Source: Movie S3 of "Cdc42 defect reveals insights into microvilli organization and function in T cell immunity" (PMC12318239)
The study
The authors delete the small GTPase Cdc42 in developing mouse T cells (Cdc42f/f CD4Cre), or inhibit it, and examine microvilli, activation, adhesion and migration.

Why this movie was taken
It belongs to the in vivo part, two-photon imaging of the popliteal lymph node of wild-type recipient mice. Dendritic cells (DCs) pulsed with OVA323-339 peptide went into the footpad; 24 h later CD4+ single-positive thymocytes with the OVA-specific OTII receptor were given intravenously; imaging began 24 h after that and lasted 2 h. Left: WT (Cdc42f/f OTII) thymocytes; right: KO (Cdc42f/f CD4Cre OTII). Green: thymocytes (CMFDA); red: DCs (CMRA); blue: Cascade Blue dextran, used elsewhere in the paper to show vessels. White boxes mark regions in the wide view; the last frame is a closer view, scale bar 20 µm. The caption says two migrating, non-interacting cells per condition were circled and tracked for 35 min, with dotted paths; it says white and red, but the frames show white and yellow. The clock starts at 00:00:00; frame interval not given. A companion movie (S4) has a similar design, so a swap cannot be fully excluded.

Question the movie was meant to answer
How do WT and Cdc42-KO thymocytes move in the lymph node, and do their speed and paths differ?

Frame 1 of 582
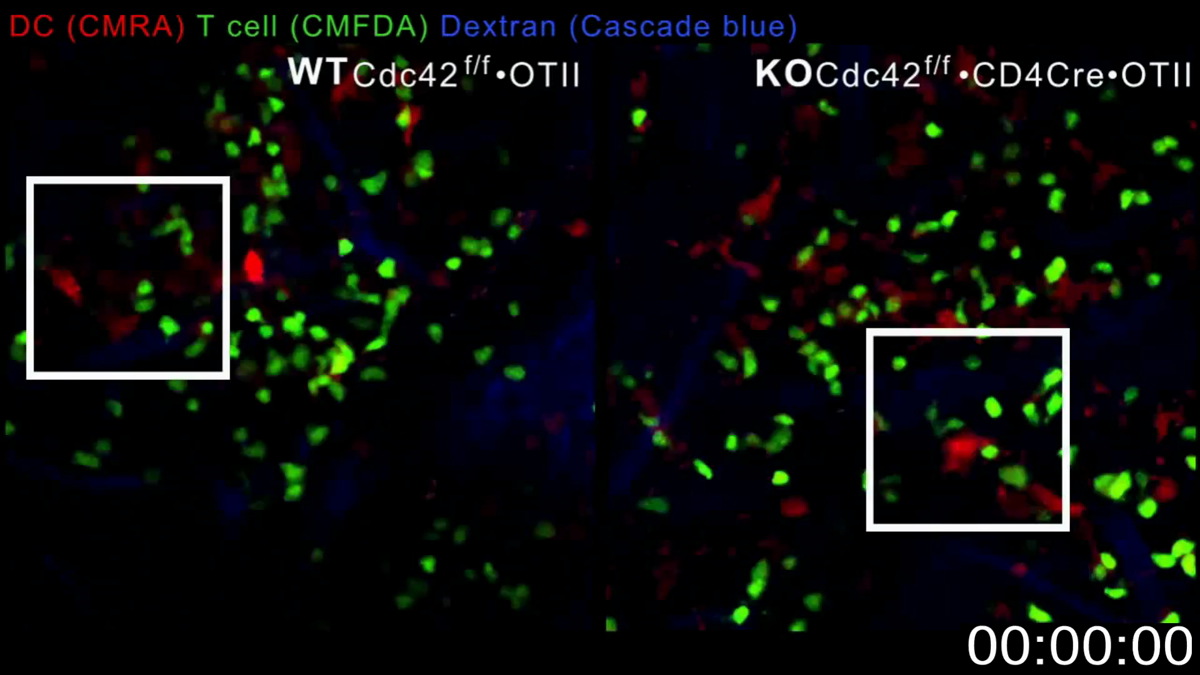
The system is antigen search in a draining lymph node. Peptide-loaded dendritic cells injected into the footpad have reached the node, and OTII CD4+ thymocytes given through the blood have joined them. Normally such T cells crawl by amoeboid movement: actin pushes out the front, myosin contracts the rear, and chemokines such as CCL21 and the stromal network sustain and guide them. They scan dendritic cells and slow or stop when the receptor recognises peptide on MHC II. Cdc42 helps organise actin and front-rear polarity, so the test is whether thymocytes lacking it move at a different speed or along different paths.

At time zero, CMFDA-labelled thymocytes of both genotypes are scattered among CMRA-labelled dendritic cells, so Cdc42 loss has not prevented entry, although this view cannot measure homing efficiency. Both populations include compact and elongated cells, suggesting a mixture of arrested and polarised states. In the boxed KO region, a rounded thymocyte lies against a large dendritic cell, a possible contact that one image cannot distinguish from passing proximity. Faint dextran bands probably mark vessels. In other priming studies, T cells one day after entry are often leaving stable contacts and regaining motility, so both behaviours are plausible here; speed and path cannot yet be judged.

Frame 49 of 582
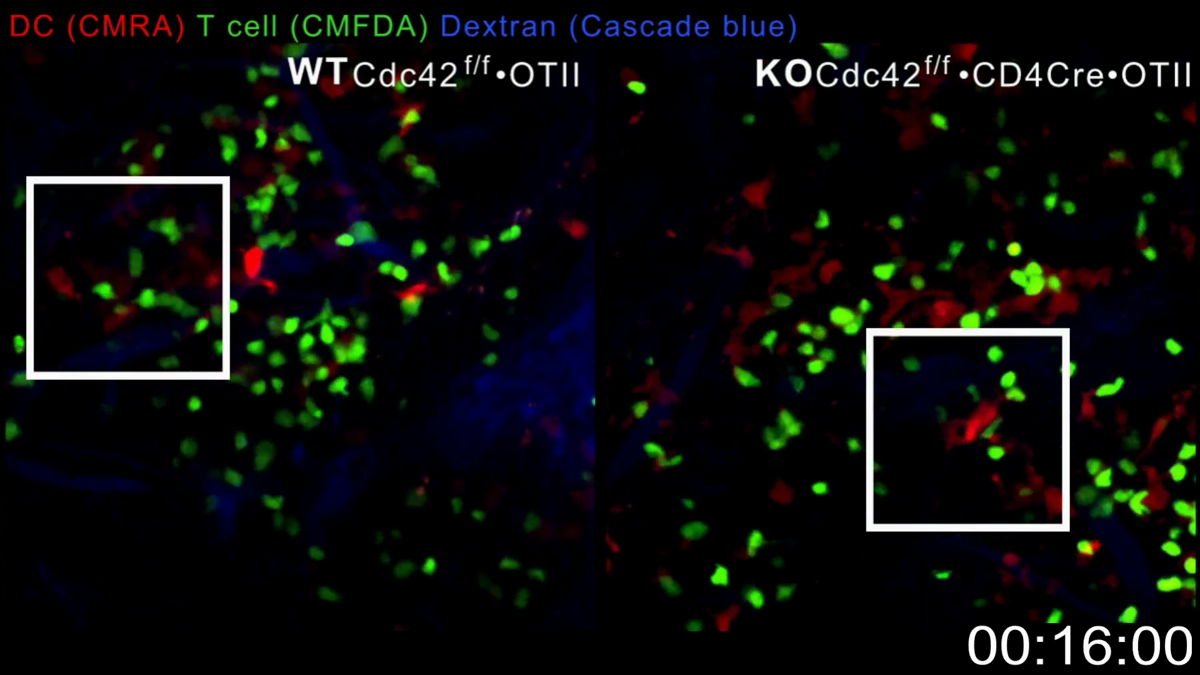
Antigen-specific thymocytes are mixing slow, contact-associated behaviour with active crawling. Beside the large dendritic cell in the boxed KO region, the rounded thymocyte stays within about a cell diameter of its starting place for 16 min and remains apposed to the dendritic cell for most of that time. This makes the contact suspected earlier more likely to be a real, prolonged one, so Cdc42 does not seem essential for lingering there. The dendritic cell then elongates and its body shifts away, so the loosening of contact reflects its own movement more than T cell departure. A second KO thymocyte touches the dendritic cell by about 10:00, and a third slides along its side from about 14:00.

Above the box, KO thymocytes gather on the dendritic-cell network, probably held by peptide-MHC recognition and integrin adhesion, though crowding or chemokine could also collect them. WT cells are likewise packed around a dim dendritic cell outside their box.

Counted across the whole field, KO thymocytes already move faster, at a median of about 1.8 µm/min against 1.0 for WT. Both are far slower than the roughly 13 µm/min reported for naive CD4+ T cells in popliteal nodes (PMC8458560), as expected if antigen is braking them. One field per genotype cannot say whether the KO cells crawl better or are simply held less.

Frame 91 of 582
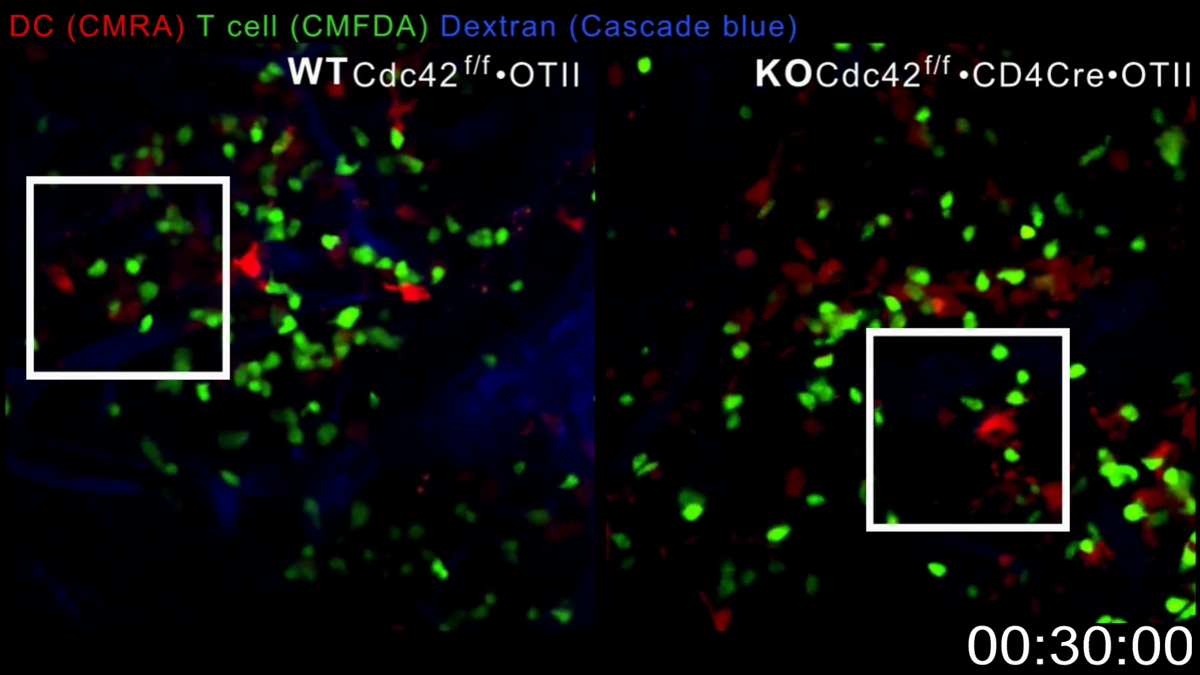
Antigen-bearing dendritic cells are losing their KO thymocytes sooner than their WT ones. Above the KO box, a tight cluster on the dendritic network spreads and breaks up between 18:30 and 23:00, and the area covered by T cells there falls by more than half by 30:00. The WT gathering around a dim dendritic cell keeps nearly all of its covered area, so Cdc42-deficient cells are probably held less firmly, although different dendritic cells may also hold differently.

Retention is not absent in the KO node. In the boxed region, the rounded cell below the large dendritic cell barely moves for another 14 min, and two neighbours hold near its upper side from about 20:30. Another KO thymocyte slides along the dendritic cell to its upper tip by about 18:00 and stays overlapping it until about 25:30, then draws away. With its earlier sliding, that contact lasted roughly 9 min or more, longer than mere passing. Another KO cell slightly farther off is just as still without a visible dendritic-cell contact, so weak intrinsic motility, adhesion to unseen stroma or contact outside the imaged depth could also stall cells.

Around one bright dendritic cell, a WT overlap lasts from about 18:00 to 27:00, another contact of several minutes. Across the field, KO cells move at a median of about 1.7 µm/min and WT cells at about 1.0.

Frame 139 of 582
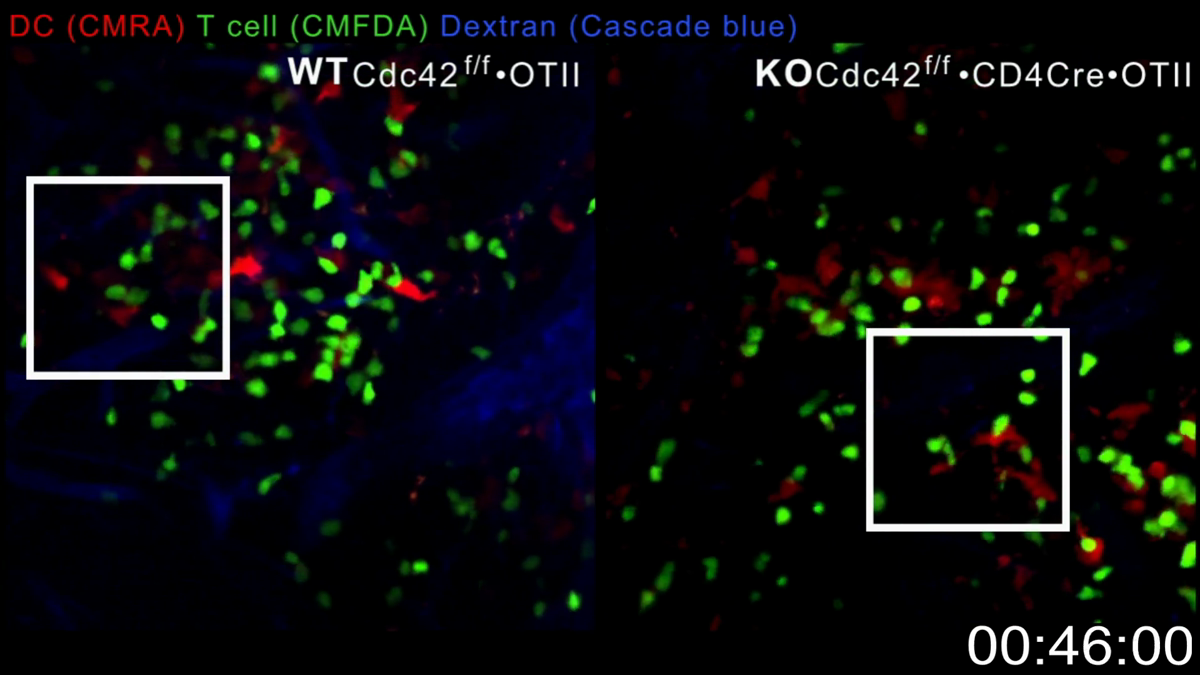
Cdc42-deficient thymocytes are still making new approaches to dendritic cells, so their stalling is not a general paralysis. In the boxed KO region, two elongated cells cross the open space beside the large dendritic cell from 32:30, one of them the cell that had just left it, and come together there by 38:00. The brighter one reaches the dendritic arm by about 42:00, lies along it at 43:30 and sits across the dendritic body at 46:00. The dendritic cell meanwhile sends a long arm toward them, then shortens and branches, so both partners bring about the encounter. Rac, driven by DOCK2, supports much of T cell crawling in other work (PMC8458560) and might sustain movement here.

Alongside this traffic, the rounded cell below the dendritic cell hardly moves, nor do two above it, although their apparent contacts change as its arms shift. Below the box, another KO cell stays associated with a compact dendritic cell, a likely lasting conjugate. WT thymocytes remain packed around their dim dendritic cell while others rearrange among steadier ones. Across the field, KO cells still move faster, at a median of about 1.5 µm/min against 1.0 for WT, with more of the fast movers among them.

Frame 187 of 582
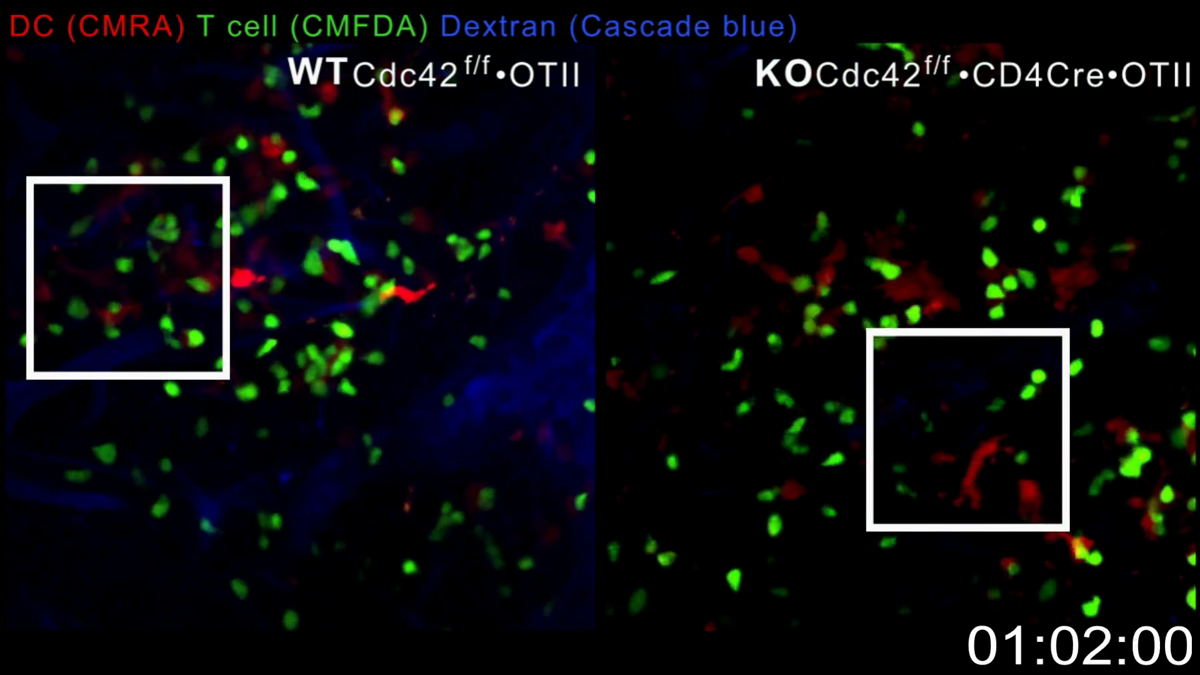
Antigen encounters in the boxed KO region are mostly loosening, while nearby contacts persist. The bright thymocyte that had crossed the dendritic cell leaves it at about 46:30 and runs up against the still pair above; by 51:30 a cell emerges on the pair's far side, so it probably slid past. Other elongated thymocytes pass beneath and along the dendritic process at 46:30–52:30, and by 62:00 only faint cells remain nearby, so Cdc42-deficient cells probably make serial contacts here, though some may simply have left the imaged depth. The dendritic process bends into an arch and then swings steeply, separating from the body beside it; what I called one large dendritic cell may therefore be two, or one joined out of plane.

The pair itself stays together without visible dendritic-cell contact, which again suggests that antigen is not the only brake. Below the box, the likely conjugate persists until about 56:30, then its thymocyte lies off-centre as the dendritic cell changes shape. Beside the box, a loose KO gathering tightens into a clump by 54:00 and holds, as expected if dendritic cells or activated neighbours retain cells.

WT thymocytes stay packed around their dim dendritic cell, whereas the network above the KO box has lost most of its earlier cluster. One WT cell overlaps the bright elongated dendritic cell at 62:00. Median speeds remain about 1.5 µm/min for KO and 1.0 for WT.

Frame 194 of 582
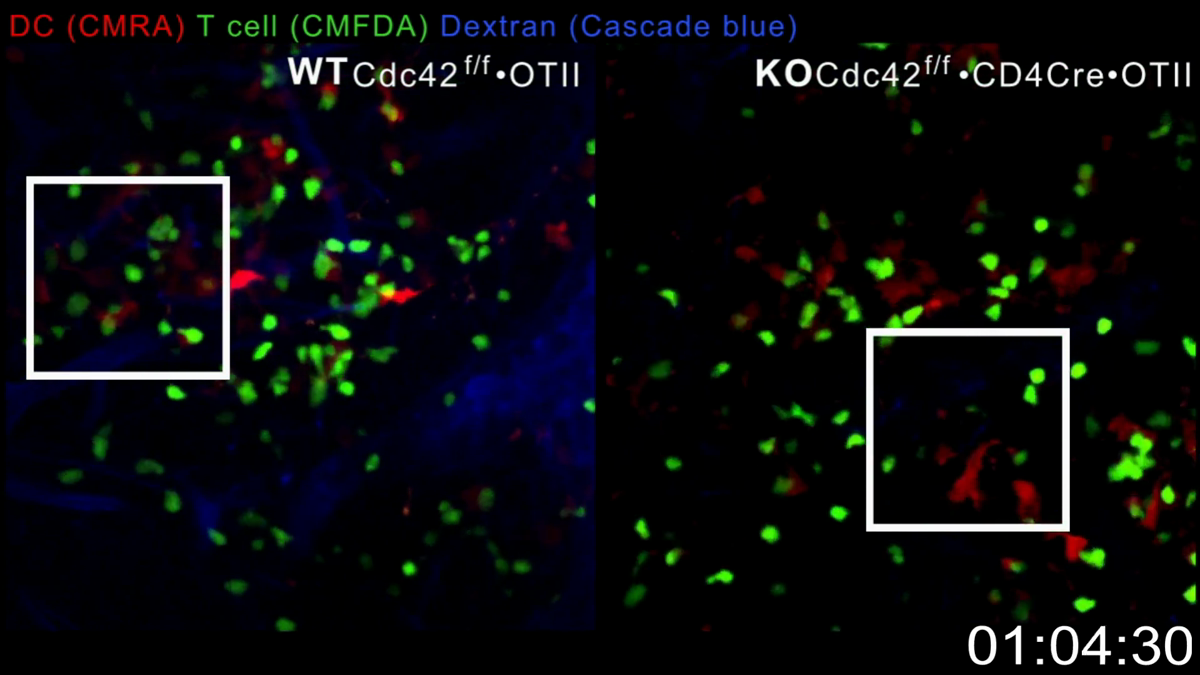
Over these two and a half minutes, antigen-bearing dendritic cells (DCs) keep some thymocytes nearby while other thymocytes move past them. Beside the KO box, a dimmer thymocyte draws up against the persistent clump by about 01:03, and the clump then reshapes without dispersing. Cdc42-deficient cells can therefore still join a gathering, probably through antigen-driven adhesion to the DCs within it, although adhesion between the T cells could contribute.

Inside the box, the close pair holds its place, but its lower cell changes shape and shifts slightly, so slow movement here is not complete inactivity. A dim cell in the open space shrinks and nearly disappears, most likely by leaving the imaged depth. The nearby DC process broadens at its base, continuing to probe. Just below the box, the overlap between a DC and a KO thymocyte is lost, although they remain neighbours.

In the WT node, the thymocyte overlapping the bright elongated DC stays in place while the DC shortens, supporting a contact lasting minutes. Both genotypes thus show retention and movement. The KO cells remain the faster population, about 1.4 against 0.6 µm/min, but so few time points make those values rough.

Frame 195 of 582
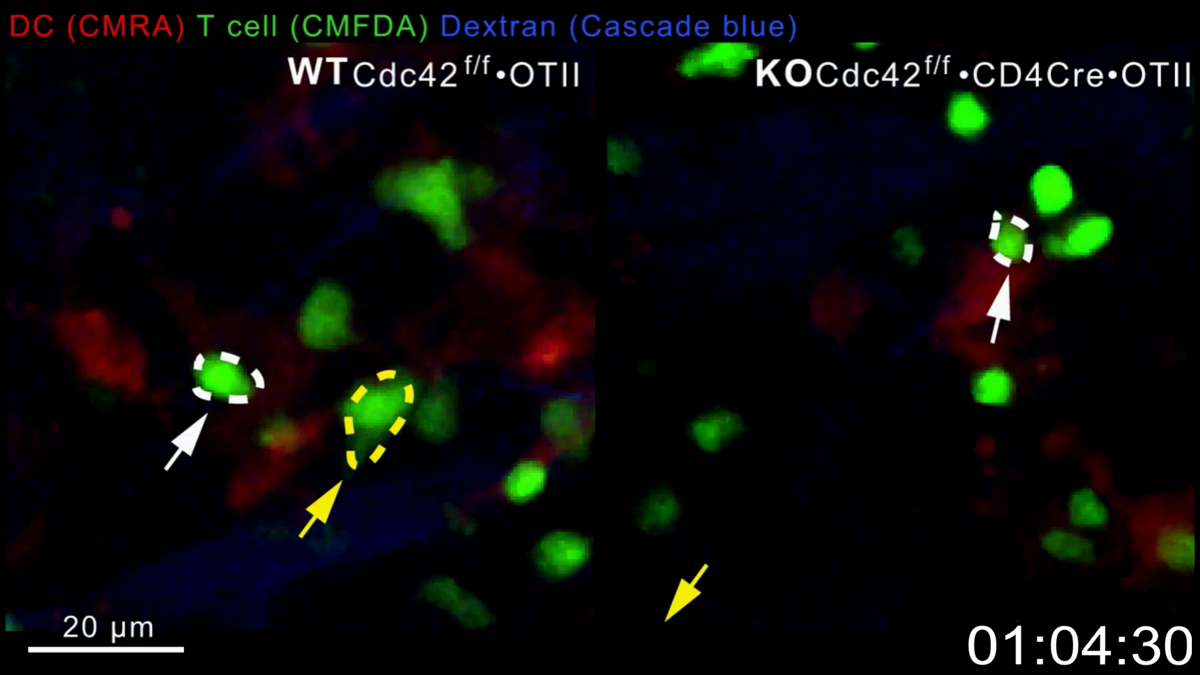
Nothing can be read as cell movement across this cut: the view jumps to single thymocytes chosen to report migration apart from lasting antigen contacts, and the clock no longer applies. The cells have rewound, and to different moments: the WT arrangement matches the wide view at about 14:30 and the KO arrangement at about 24:00. What follows therefore revisits cells already seen, at higher magnification, and the two genotypes are not being shown simultaneously.

Among WT cells, one tracked thymocyte is compact, while the other is about 12 µm long and tapers to one end, probably a polarised crawler with a trailing uropod, though direction needs later frames. The tracked KO thymocyte is small and rounded and overlaps the DC's upper edge. Although described as non-interacting, it is the KO cell that had already overlapped this DC since about 16:30, so a real contact is likely and could slow it independently of Cdc42, unless the two lie at different depths. The second KO cell is not yet visible at its arrow. These few shapes cannot establish a polarity defect; the paths can now test speed.

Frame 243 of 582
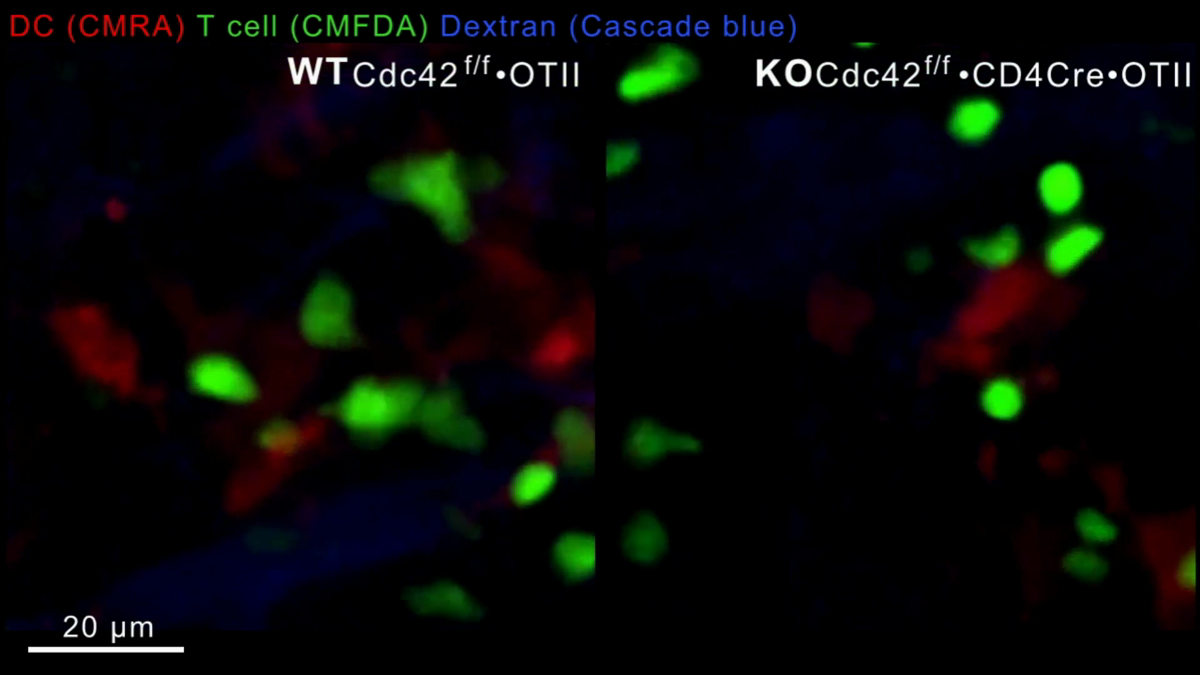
The Cdc42-deficient thymocytes can still polarise and crawl, while cells of both genotypes near dendritic cells mostly change shape in place. The view is held still for most of this stretch, so all the change comes in its last part, which covers only a minute or so of tissue time.

In the open space beside the KO dendritic cell, an unmarked thymocyte, probably the same one, ends about 7 µm farther from it, with a tapered tail on the side it left. That is roughly 4–5 µm/min, and the form expected of a front-rear polarised crawler with myosin contracting its rear, so Cdc42 is not strictly required for this. The marked KO thymocyte shifts only 2–3 µm and flattens into a crescent along the dendritic cell's upper edge, which makes real contact likelier and weakens its use as a non-interacting cell.

The elongated WT thymocyte withdraws its taper and forms a new point to one side, with little net advance. This may be repolarisation rather than a stable uropod, although a dim cell behind it contributes to the outline. The other marked WT cell stays put.

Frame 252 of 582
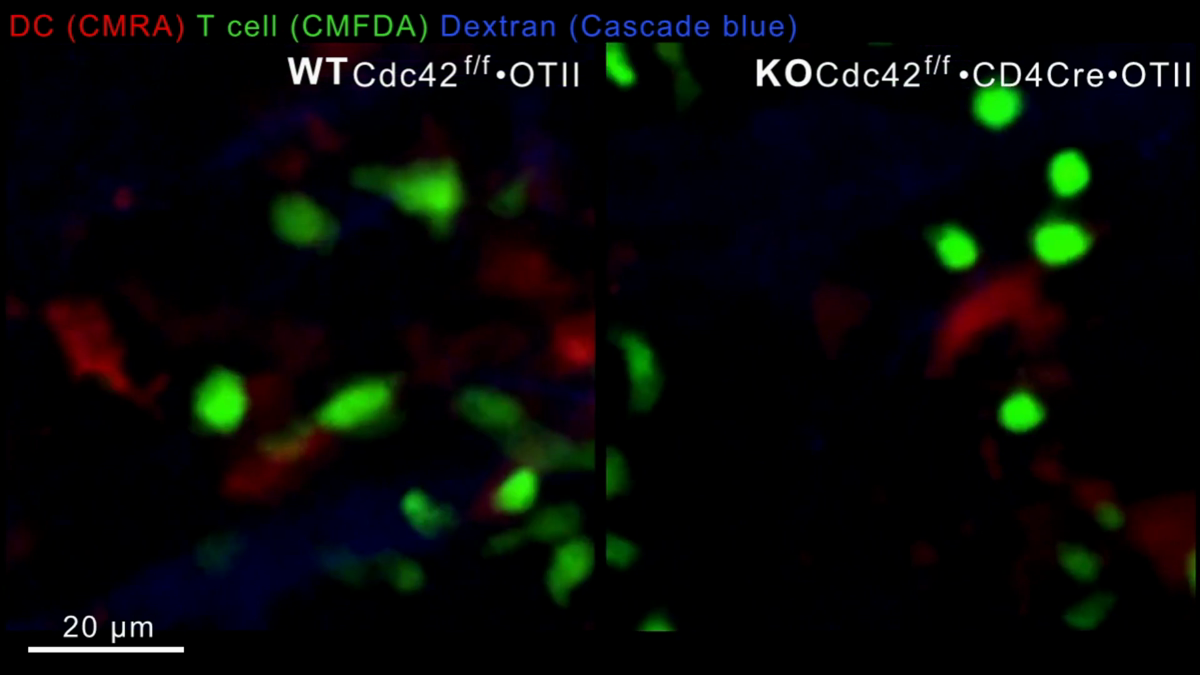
Thymocytes of both genotypes are crawling through the node over these 3 min, while their neighbours near dendritic cells stay put. A dimmer WT thymocyte moves about 12 µm: it stretches into a rod, draws up a tapered rear and then rounds, suggesting protrusion followed by rear contraction. The tailed KO thymocyte advances about 9 µm after turning sharply, so Cdc42 loss leaves it able to steer as well as crawl. Both panels advance in the same 30 s steps, so these are about 4 and 3 µm/min, but one cell each cannot compare speeds.

The KO thymocyte I suspected of real contact now brightens, rounds up and sits about 5 µm from its earlier place, clear of the dendritic cell as that cell arches. It had overlapped the dendritic cell for some 9 min before this, so it looks like a finite contact ending rather than a cell merely passing by. The KO cell below it and the pair above shift only 2–3 µm. In the WT node, a bright thymocyte stays beside a dendritic cell and elongates, while the dimmer cells strung behind it separate and move off, probably as independent migrants.

